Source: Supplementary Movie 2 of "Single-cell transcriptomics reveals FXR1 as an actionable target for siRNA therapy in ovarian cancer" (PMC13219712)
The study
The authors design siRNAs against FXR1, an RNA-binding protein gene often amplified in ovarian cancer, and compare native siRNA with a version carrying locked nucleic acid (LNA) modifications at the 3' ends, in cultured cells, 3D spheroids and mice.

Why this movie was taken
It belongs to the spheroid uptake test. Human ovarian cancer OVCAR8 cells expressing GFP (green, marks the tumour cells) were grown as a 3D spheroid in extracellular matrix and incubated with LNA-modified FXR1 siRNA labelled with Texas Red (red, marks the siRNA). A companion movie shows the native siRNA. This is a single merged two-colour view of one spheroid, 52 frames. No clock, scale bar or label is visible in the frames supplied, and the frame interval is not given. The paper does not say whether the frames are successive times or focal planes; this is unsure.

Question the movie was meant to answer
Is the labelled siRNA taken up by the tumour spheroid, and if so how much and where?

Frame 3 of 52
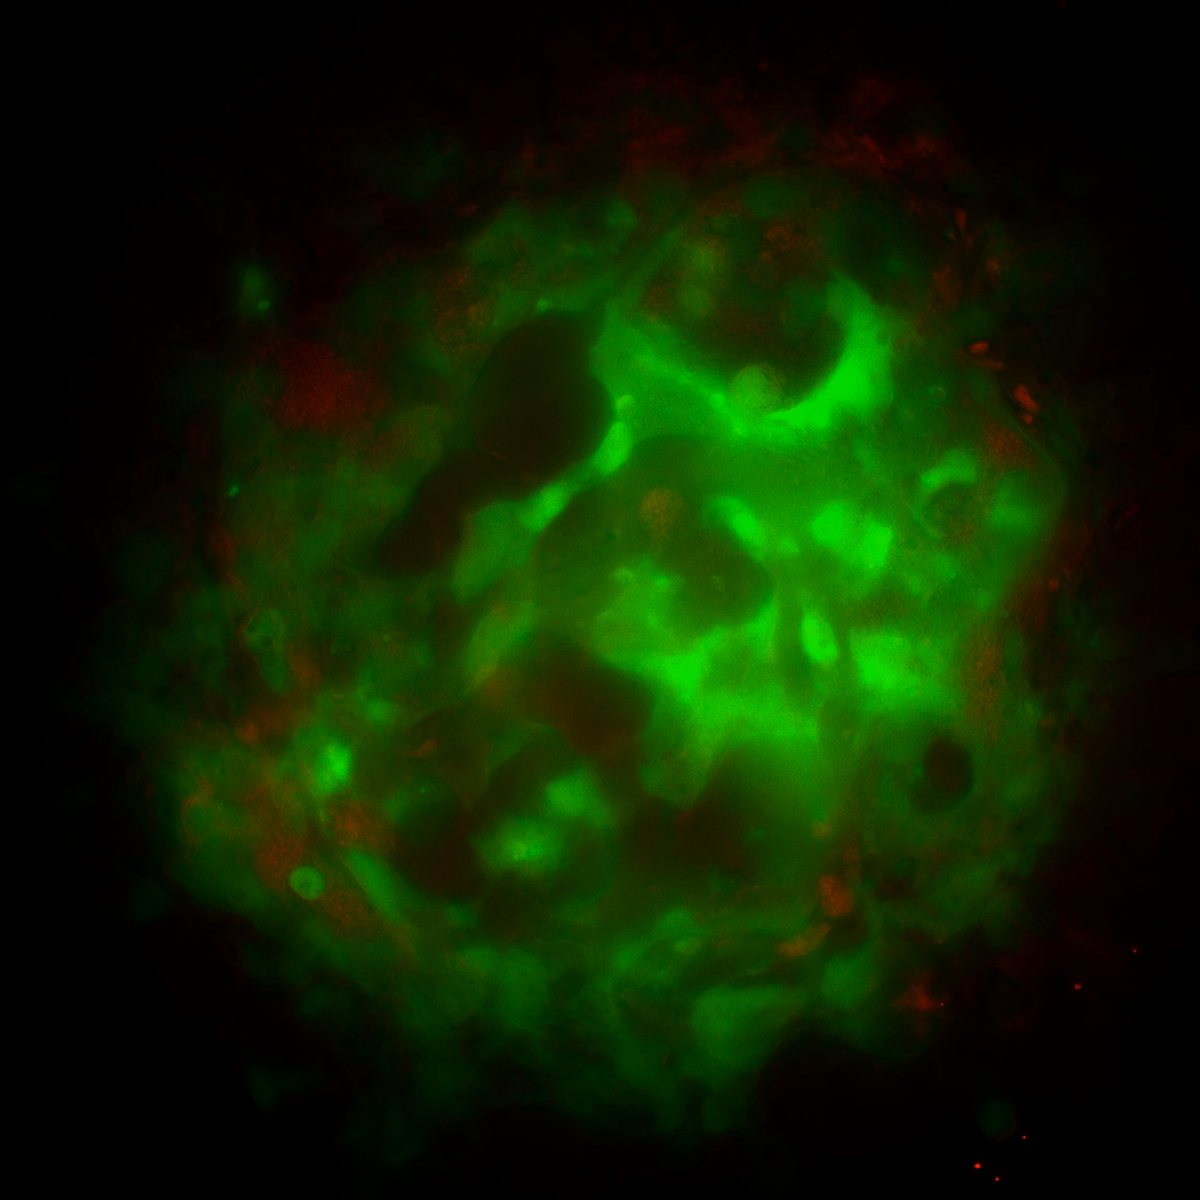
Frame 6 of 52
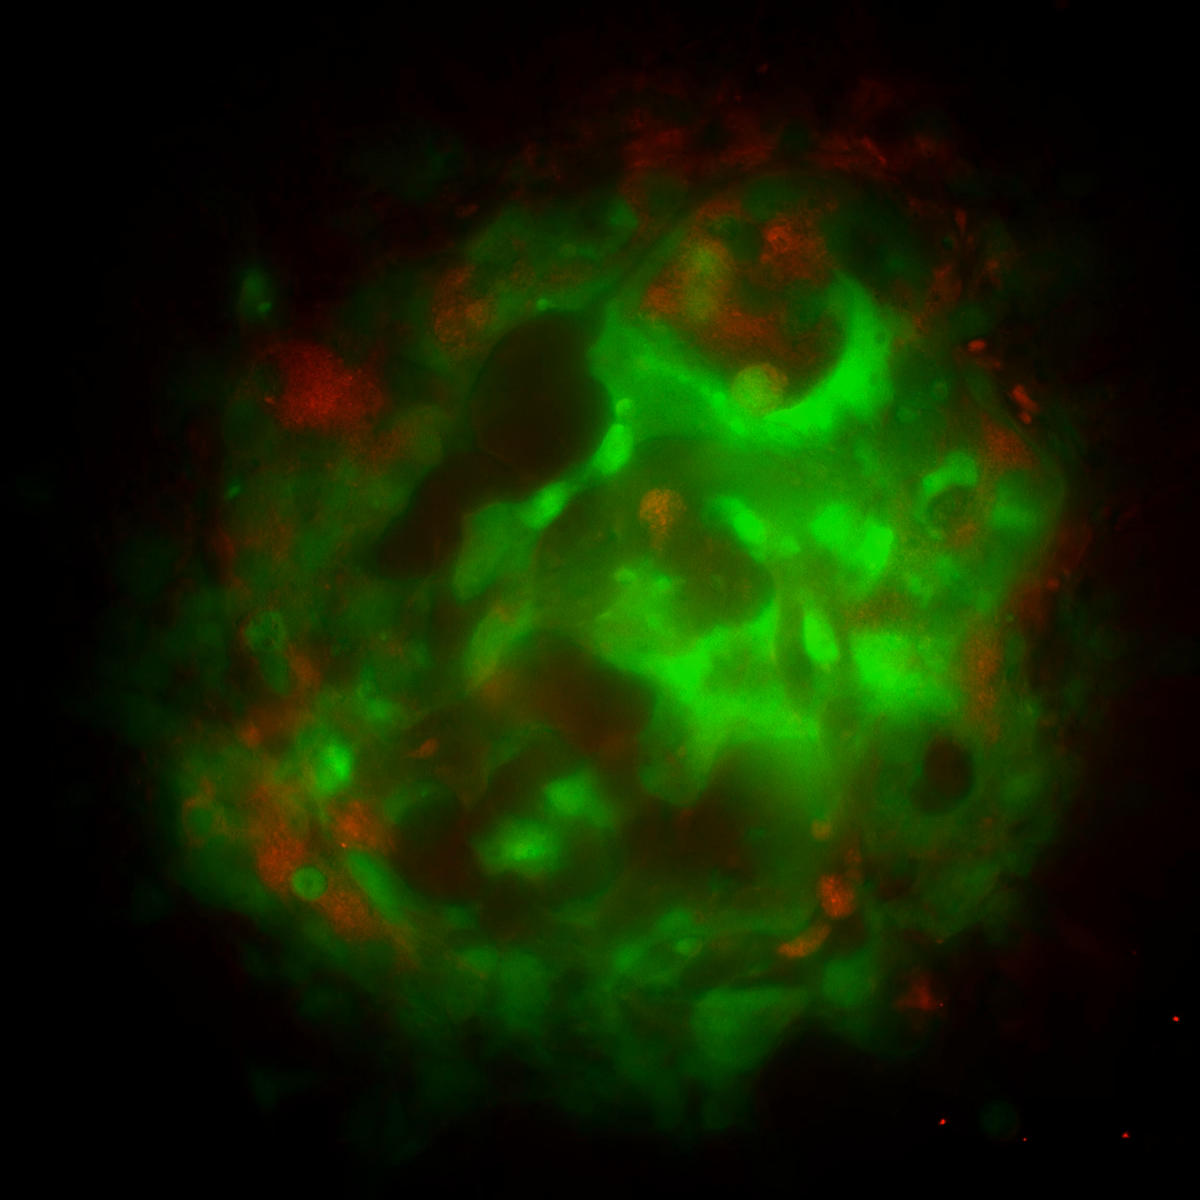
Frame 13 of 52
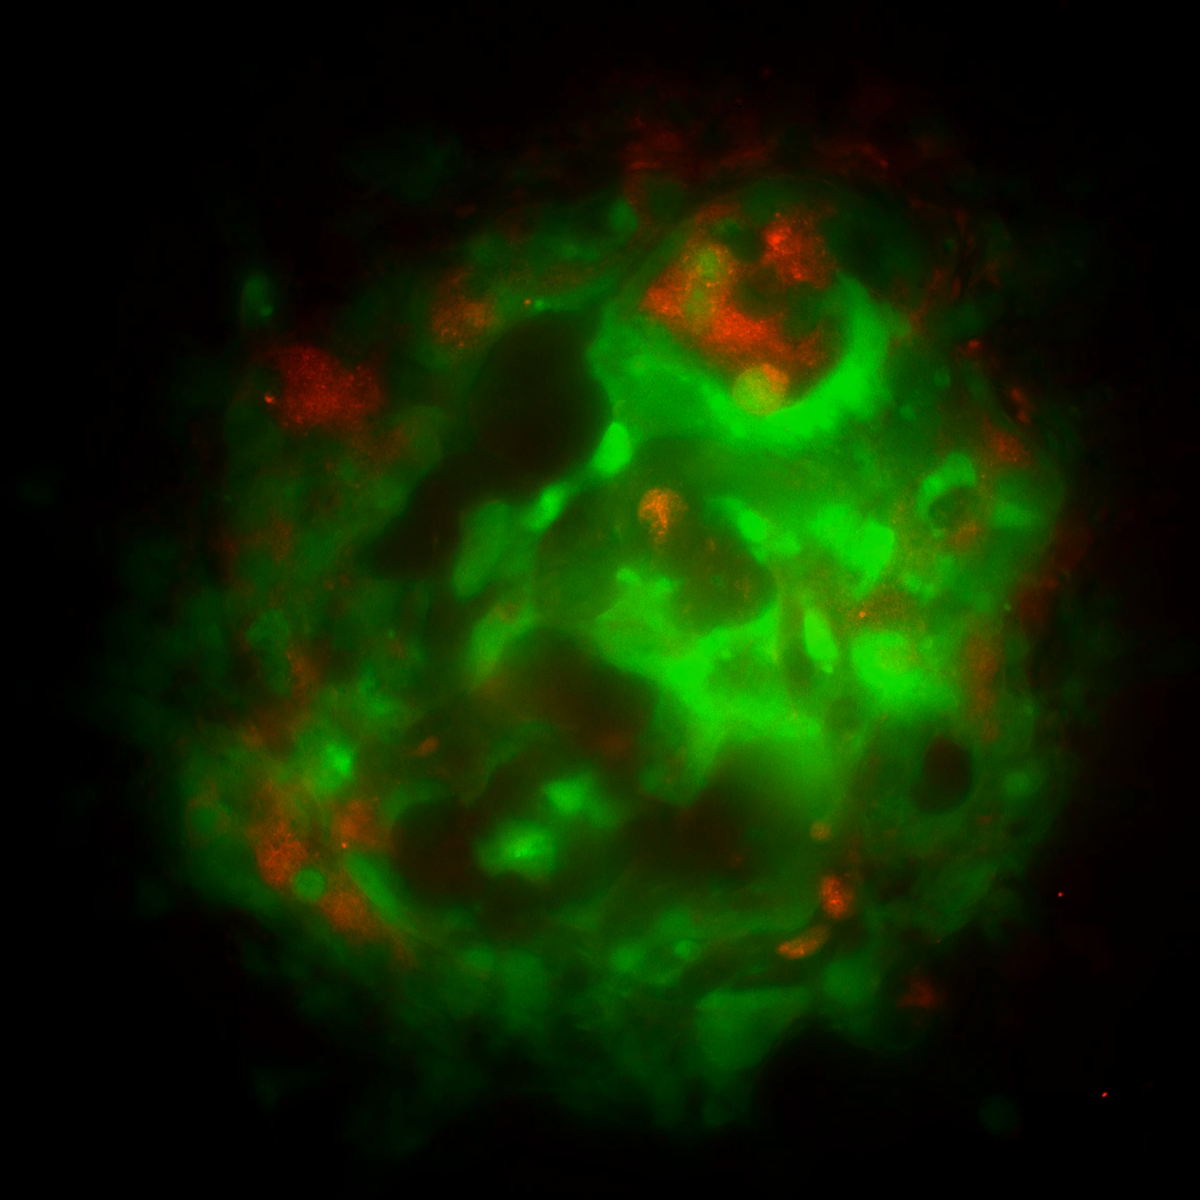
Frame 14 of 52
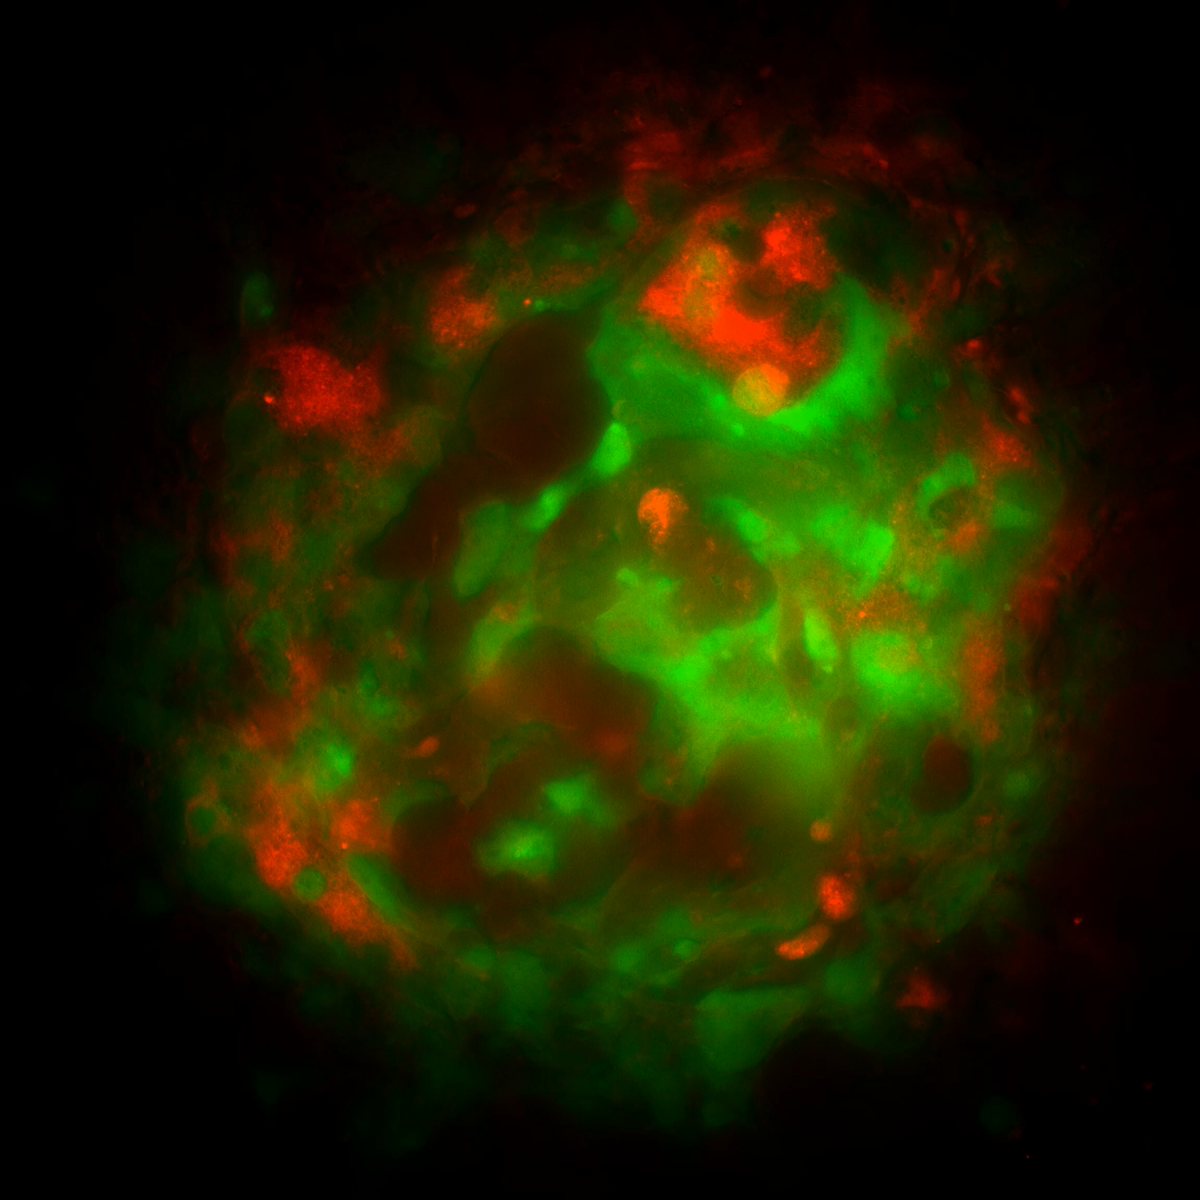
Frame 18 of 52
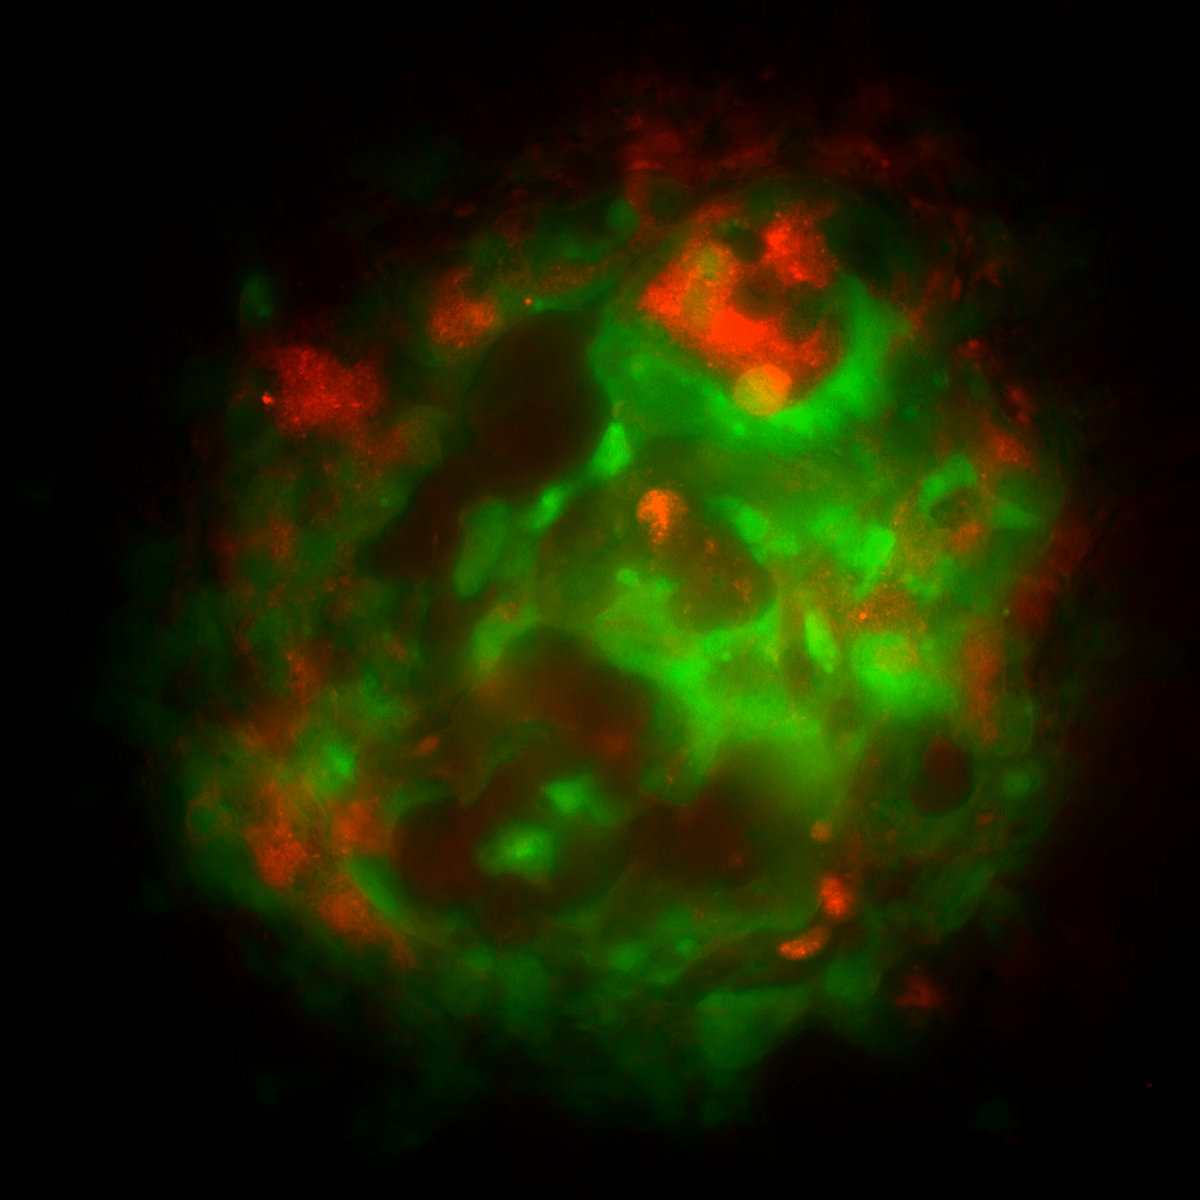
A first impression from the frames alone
A walled pocket of GFP-poor bodies takes most of the siRNA while the GFP-bright cells touching it take little. Seen: Texas Red fills the granular bodies to the top of the display range by about frame 14. It stops at a sharp, partly straight border against the crescent, whose cells stay poorly labelled to frame 52. The contact is direct, so distance from the rim cannot explain the difference. Inference: the crescent may line a lumen that holds shed, dying, leaky cells which bind nucleic acid, and its cells or junctions may act as a barrier. Alternatively, the bodies are living low-GFP cells with strong endocytosis. If they are dead, whole-spheroid Texas Red would overstate delivery to living tumour cells. Strong GFP may mask weak Texas Red in the crescent, but a depot-level signal there should still show.

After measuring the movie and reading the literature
Labelled siRNA piles up beside near-unlabelled tumour cells
In one tumour spheroid, one patch of dim-green granular material gathered red-labelled siRNA while the bright-green cells cupping it stayed mostly unlabelled, but the patch holds only about a tenth of all the red signal and whether its cells are dying was not tested.

A GFP-bright crescent of tumour cells cups a patch of dim-green, granular material: one pocket, in one spheroid. Red siRNA signal climbs in the patch from the first frames while the crescent's right arm barely changes: 160 against 2 at frame 13, and 211 against 10 at frame 52. The arm lies nearer the projected rim than the patch (133 against 170 px), so distance from the edge does not explain the difference. The border is sharp on two sides and gradual on the third.

Whether the patch is dead could not be tested: the movie has no viability dye, nuclear stain or separate confocal channels.

Three parts of the claim fail. The patch holds 10-12% of the red, not most. Its saturation 'by frame 14' arises in one step, when red doubles across the image and green drops: an acquisition or display change. And low GFP is not what selects for uptake: a GFP-bright round body on the wall fills strongly, two GFP-dim bodies inside do not, and over the spheroid uptake is unrelated or weakly positively related to GFP. Low red is clipped under bright GFP, but a plausible correction lifts the crescent only to about 20-47. Red at the crescent base also rises late, to 45.

Of five round bodies followed, three lose GFP, one of them abruptly: between frames 27 and 28 it drops by about a third. It is the largest one-interval loss by area, though not distinctly the deepest. Neighbouring bodies and the crescent do not step. Membrane rupture would explain it, but three measurements do not help that reading: its red rise, about 8 units, reverses within four frames; no green is seen spreading outward; and GFP was already declining. Local movement is not excluded.

The patch is most simply dying or shed cells and debris that gather siRNA (about 0.45). Living, strongly endocytic low-GFP cells are a close rival (about 0.30), since the red is granular and persistent. The material was red before the abrupt GFP loss. No measurement supports a crescent barrier.

The native siRNA movie shows no such patch, but it is one different spheroid with hardly any red. The paper shows what looks like this spheroid in Fig. 2b and reports only higher uptake. Uneven oligonucleotide delivery in spheroids is known (PMC4027982). What is added is one live example of a labelled patch against its touching neighbours. A viability dye with unmerged confocal channels, in several spheroids, would decide between the readings.

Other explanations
1) Living low-GFP cells with strong endocytosis or heavy complex uptake: about 0.30. For: persistent granules; similar granular patches at the left and lower-left rim; LNA siRNA reported with lysosomes and then cell-filling at 24 h in 2D (Fig. 2c). Against: GFP loss in 3 of 5 bodies. 
2) One large cell or cell-in-cell structure with the crescent flattened round it: about 0.10. For: crescent shape and vacuole-like round bodies. Against: no membranes or nuclei seen. 
3) Extracellular precipitate or complexes trapped in a cleft: about 0.12. For: coarse clumps, free red specks outside. Against: large GFP-dark voids stay weakly red (34-62 against 211 at frame 52), so cavities as such do not fill. 
4) Display, spectral or compression processing as the whole cause: about 0.03; it does exaggerate the later contrast. 
For the GFP loss alone: movement or focus change of that body instead of rupture, about 0.35. Against it, two neighbouring bodies and the crescent do not step.

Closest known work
Nearest opened: PMC4027982 (passages): complexed labelled oligonucleotides distribute very heterogeneously in tumour spheroids, over three decades of intensity by flow cytometry. Same: uneven spheroid delivery. Differs, and left as new: a live view of one patch and its touching neighbours, with loss of GFP in bodies of the patch. 
PMC9140188 (opened, passages): FITC-siRNA dendriplexes in MCF-7 spheroids, about 4-7% of cells positive for some complexes; live/dead measured separately. No link between dead cells and siRNA in the passages read. 
PMC10630948 (opened, passages): polyplex size and penetration in ovarian cancer spheroids; no pocket or death link seen. 
PMC8358442 (opened, passages): ovarian cancer spheroids form lumina, suggested to be apoptosis-independent; no siRNA. 
PMC8110618 (abstract opening only): cyanine label makes a small tracer bind dead cells. 
PMC6980413 (abstract opening only): trypan blue enters and concentrates in membrane-compromised cells.

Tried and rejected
Pocket as main sink: rejected, 10-12% of red. GFP level as a general predictor: rejected, correlations near zero or positive. Saturation by frame 14 as biology: rejected, one-step display or acquisition change. Distance from the rim: does not explain it. Colour-matrix error as whole cause: too small. Lasting siRNA entry at the GFP loss: not supported, red rise of about 8 reversed within four frames. GFP loss as the deepest in the movie: rejected, only the largest in area. Global focus jump at frames 27-28: unlikely, neighbouring bodies and crescent do not step; local movement not excluded. Cavity filling: voids stay weak. Repeat in the native siRNA movie: none. Searches for siRNA piling up in dead spheroid cells gave no direct match.

